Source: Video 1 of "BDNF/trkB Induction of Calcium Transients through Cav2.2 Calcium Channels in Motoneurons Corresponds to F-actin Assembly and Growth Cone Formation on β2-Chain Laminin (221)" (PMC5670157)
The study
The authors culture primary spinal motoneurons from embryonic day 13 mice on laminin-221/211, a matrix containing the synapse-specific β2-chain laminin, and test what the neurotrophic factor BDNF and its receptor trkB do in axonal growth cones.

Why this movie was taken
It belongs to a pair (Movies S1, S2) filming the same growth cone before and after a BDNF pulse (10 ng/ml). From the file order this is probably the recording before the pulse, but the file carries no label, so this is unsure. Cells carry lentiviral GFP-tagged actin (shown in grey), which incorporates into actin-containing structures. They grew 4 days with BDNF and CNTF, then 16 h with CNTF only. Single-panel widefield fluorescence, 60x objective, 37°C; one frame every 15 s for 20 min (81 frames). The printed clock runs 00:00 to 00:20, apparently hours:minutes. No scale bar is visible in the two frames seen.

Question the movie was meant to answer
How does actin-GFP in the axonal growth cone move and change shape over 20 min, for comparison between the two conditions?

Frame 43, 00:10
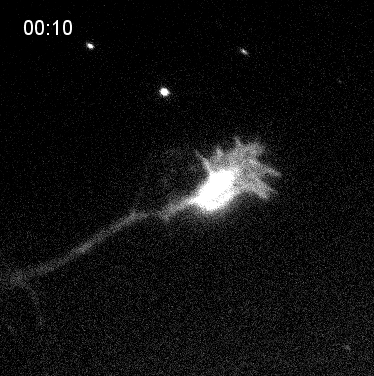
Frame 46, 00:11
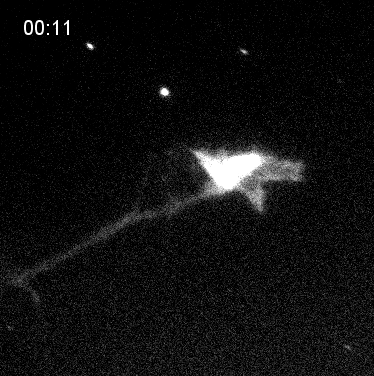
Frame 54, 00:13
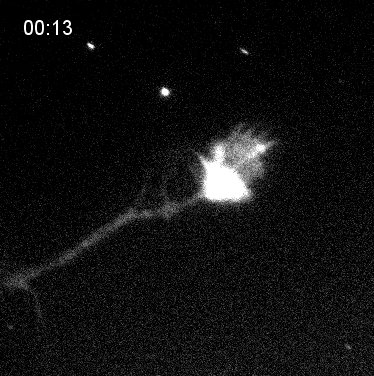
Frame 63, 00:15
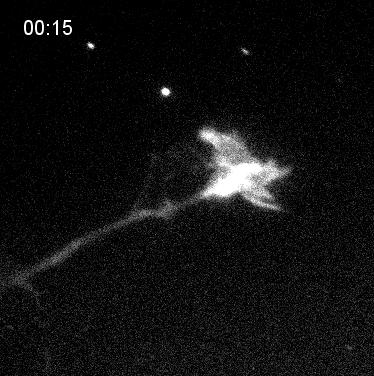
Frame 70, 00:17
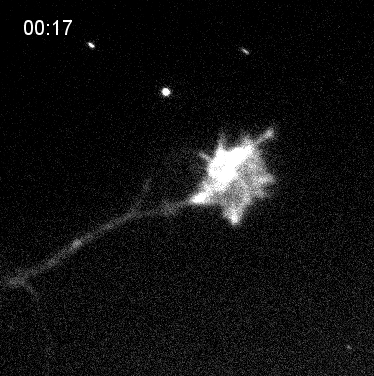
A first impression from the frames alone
Protrusion may sweep repeatedly in one direction around the front, then restart on the sheet-side flank. The notes describe exploration swinging between flanks. The sampled frames suggest the swing has a handedness. Lamella opens on the sheet-side flank at 42 and the forward, opposite-side lobes dominate by 46. A new lobe appears on the sheet side at 53-58, and weight has moved to front and opposite flank by 63-65. The sheet-side rib of 67-69 gives way to opposite-flank lobes at 69-71. The broad sheet of 74-76 ends with a bright patch and spikes on the opposite flank at 78-81. Resets look like fresh protrusion on the sheet side (clearest at 53) rather than a sweep back. Handed filopodial rotation driven by myosin V is known from other growth cones, and lateral actin waves along an edge are known from other cells. That either acts here is a guess. Four loose cycles in one cell, chosen afterwards, could be chance.

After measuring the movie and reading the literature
No one-way sweep around the growth cone
The tip of this growing nerve fibre pushes out lobes that look as if they circle one way and restart, but only one of five back-and-forth swings fits that description, and measurement over the whole movie finds no preferred direction.

Two things limit this report: it rests on one growth cone, and the tests that would decide on a mechanism (many cones, known camera orientation, myosin inhibition) cannot be run on these files.

The first reader suggested that protrusion sweeps from the flank beside the faint sheet, across the front, to the other flank, then restarts. The lobes named are really there. The repeated one-way cycle is not.

I corrected drift, left out the contrast ramp, and followed edge and actin around a fixed centre. Two slow swings do run the claimed way in frames 42-81: 57-70 and 74-81, separated by a quick return at 70-74. But of 5 complete swing pairs in frames 14-81, only 1 has the claimed slow sweep and fast reset; in the other 4 the faster leg is the one toward the opposite flank. Frames 42-57 are a slow swing the wrong way. Net drift is about zero, profile shifts go both ways, and raw edge correlation gives no significant direction in nine settings.

Some numbers did favour the claim. Edge asymmetry is negative in 29 of 36 settings, and in the front sector it reached p of about 0.015 at one centre. I therefore simulated cones whose ribs only lengthen and shorten, with no sideways movement. Of 100, 24 were at least as extreme, so this support falls away. A weak sweep is not excluded: a synthetic lobe of 12 pixels was found in only 55-70% of trials, against 80-97% or more for 16-20 pixels.

The same control went against my own first reading, rearward flow on both flanks. The opposite-flank value is matched in 44 of 100 simulations, and in Video2 that half moves the other way. I withdraw it. Sheet-ward actin on the sheet flank remains in both movies (2 and 0 of 100 simulations), although Video1's edge there is unremarkable (24 of 100).

Video2, identified by Fig. 7E as the same cone after BDNF, has lateral movement opposite to the claim over frames 14-80 (1 of 100 for edge, 0 of 100 for actin), seen as a rib swinging over in frames 15-19. So the claim repeats in 0 of 1 other movies.

The paper measures speed along lines from the centre; nothing I read reports angular direction. The nearest work opened describes screw-like filopodial rotation in growth cones and laterally moving filopodia in migrating cells. What is seen here is irregular protrusion; its cause is untested, and nothing new is left of the claim.

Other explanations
(1) Sustained handed sweep, including one driven by myosin V, about 4%. For: swings 57-70 and 74-81; clockwise on screen agrees with the reported growth cone direction if the image is not mirrored (orientation unknown). Against: 1 of 5 swing pairs, no net drift, opposite sign in Video2. Myosin V is untested.
(2) Excitable lateral waves with random direction, about 10%. For: lobes spread both ways; known in other cells. Against: no coherent frame-to-frame shift, though 15 s may be too slow.
(3) Weak negative edge bias limited to the front in 42-81, about 4%. For: checks. Against: 24 of 100 simulations as extreme, actin disagrees, many sectors tried.
(4) Rearward flow on both flanks, about 1% as the cause of the apparent sweep. For: sign divergence in 18 of 18 settings in Video1, opposite flank surrogate p 0.01-0.015. Against: radial-only simulations show the same divergence of signs in 20 of 100 at this length; Video2's opposite half has the wrong sign.
(5) Drift, contrast or saturation artefact, about 1%; drift corrected and ramp excluded.

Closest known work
Nearest opened: PMC5736583 (passages): growth cone filopodia rotate as a right-handed screw, eight cones in 3D DIC, with clockwise neurite turning. Same: growth cone and the direction suggested. Differs: filopodia turning about their own axis, not lamella lobes cycling round a front; no such handedness was found here. Nothing is left as new from the finding as claimed.
PMC2910478 (opened at passages): lateral filopodia move along the lamellipodium or toward the cell body; one-sided flow goes with turning the opposite way. Nearest to Video2's sheet-ward movement. Differs: migrating cells.
PMC3914813 (opened at passages): transient lamellipodia and lateral waves in different directions; other cells and a model.
PMC4713067 (opened at passages): growth cone lamella cycles of 86.5 s in DRG neurons; handedness not tested in the passages read.
PMC8960877 and PMC3281045: abstract openings only; filopodial twist, and retrograde flow in growth cones.

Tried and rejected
Polar centre (205,222): at the core edge, spurious angles, replaced. Edge velocity correlation: nothing, all p>=0.16. Sawtooth skew: p 0.23-0.70. Linear detrending of 14-41: isolated positive edge result, +5.6, p=0.015, not carried by other settings. Two-flank rearward flow: withdrawn after the radial-only control. Flank split in 14-41 had opposite-flank actin p=0.012, from the shuffle null now judged too lenient. A check returned no output and was rerun as checks. No correction for multiple tests. Not possible here: other cones, known camera orientation, faster sampling, myosin inhibition.

